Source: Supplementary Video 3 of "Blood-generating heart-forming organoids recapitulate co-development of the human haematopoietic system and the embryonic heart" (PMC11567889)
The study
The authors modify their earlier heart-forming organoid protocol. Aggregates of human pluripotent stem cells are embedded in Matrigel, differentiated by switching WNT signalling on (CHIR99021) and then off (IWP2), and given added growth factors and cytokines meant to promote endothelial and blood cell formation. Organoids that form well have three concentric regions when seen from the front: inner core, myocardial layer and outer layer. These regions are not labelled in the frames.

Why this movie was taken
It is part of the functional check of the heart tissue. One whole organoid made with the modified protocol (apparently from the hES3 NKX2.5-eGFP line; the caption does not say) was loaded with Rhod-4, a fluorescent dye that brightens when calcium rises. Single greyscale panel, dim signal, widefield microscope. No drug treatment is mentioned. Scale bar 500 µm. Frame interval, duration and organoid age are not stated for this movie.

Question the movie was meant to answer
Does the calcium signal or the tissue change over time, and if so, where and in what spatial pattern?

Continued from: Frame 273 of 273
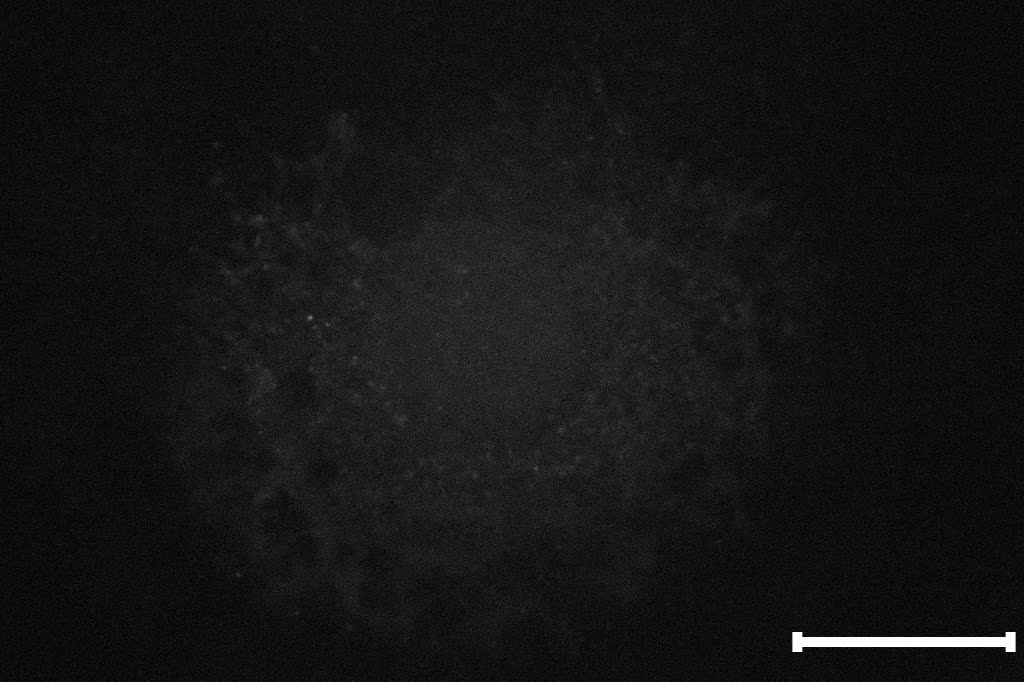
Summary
The organoid behaves as a spontaneously paced, electrically coupled, contracting tissue. It fired eleven calcium waves, with onsets near frames 1, 25, 51, 81, 110, 139, 169, 190, 215, 241 and 265. In each, Rhod-4 rose first in the same leading rim, reached the far meshwork and its projecting clump about two frames later, and faded in that order over roughly 10 to 15 frames. Each wave was followed, a frame or so later, by a small contraction: the leading rim moved about 3 µm toward the core and the far side about 2 µm, and both returned well before calcium had fully cleared.

The probable mechanism is known from other cardiac tissue. Pacemaking cells depolarise, gap junctions pass the depolarisation on, L-type channels and ryanodine receptors raise calcium, and the myofilaments shorten. SERCA and the sodium-calcium exchanger then clear it, although exchanger expression was lower in the original organoids than in human hearts (PMC8192303). Cycles began near 25 frames, lengthened to about 29 to 30 after frame 51, shortened once to about 22 at frame 190, then returned to about 25. The starting rim, lag and size of the wave held throughout. Without a frame interval, beat rate and conduction speed cannot be given.

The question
Calcium clearly changes over time, in repeated waves through the ring of tissue around the core. The leading rim lights while the far side is still dim (frames 26, 82 and 267), the far side stands out as the rim fades (frames 58, 144, 222 and 247), and both are quiet between beats (frames 77, 138 and 238). The core brightens by only a few percent in each beat, which light from active tissue out of focus could explain; a weak response of its own cells is not excluded. The tissue also changes: it contracts toward the core in every beat and relaxes, by too little to be obvious by eye. Rhod-4 does not identify cell types, so assigning the signal to myocardium remains an inference, though the inward pull makes muscle likely.

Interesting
First, the cycle varied by about a third while the starting rim did not. The stretch of rim carrying a small outer projection led its neighbours in the beats whose onset was captured. One dominant site with a variable discharge rate would explain this. I am confident of the variation, less so of a single site. Faster voltage imaging with HCN4 staining, then local ablation of that stretch, would test it.

Second, the wave leaves the rim both ways but seems to reach the far side mainly along one flank. Activation there advances steadily toward the clump, which is among the last places to light. On the other flank, beside a large dark gap, activation time jumps by nearly two frames over a short distance. The gap probably blocks or slows conduction; dim signal beside it makes this moderately certain. Earlier organoids of this kind showed circular beating or a wavefront from a distinct initiation point (PMC8192303), and this one combines a fixed start with travel around the ring. Connexin 43 and troponin staining beside the gap, or a cut through the open flank during imaging, would decide.

Third, one bright speck beside the core rose about a frame after its neighbours, peaked about two frames late and cleared sooner (for example frames 146, 175, 222 and 247). It could be a weakly coupled cardiomyocyte or a non-myocyte responding to them. It also dips briefly during contraction, so movement out of focus may exaggerate how late it peaks. The late rise is fairly certain, its cause a guess. Post-imaging staining of that cell and a gap-junction blocker such as carbenoxolone would help.

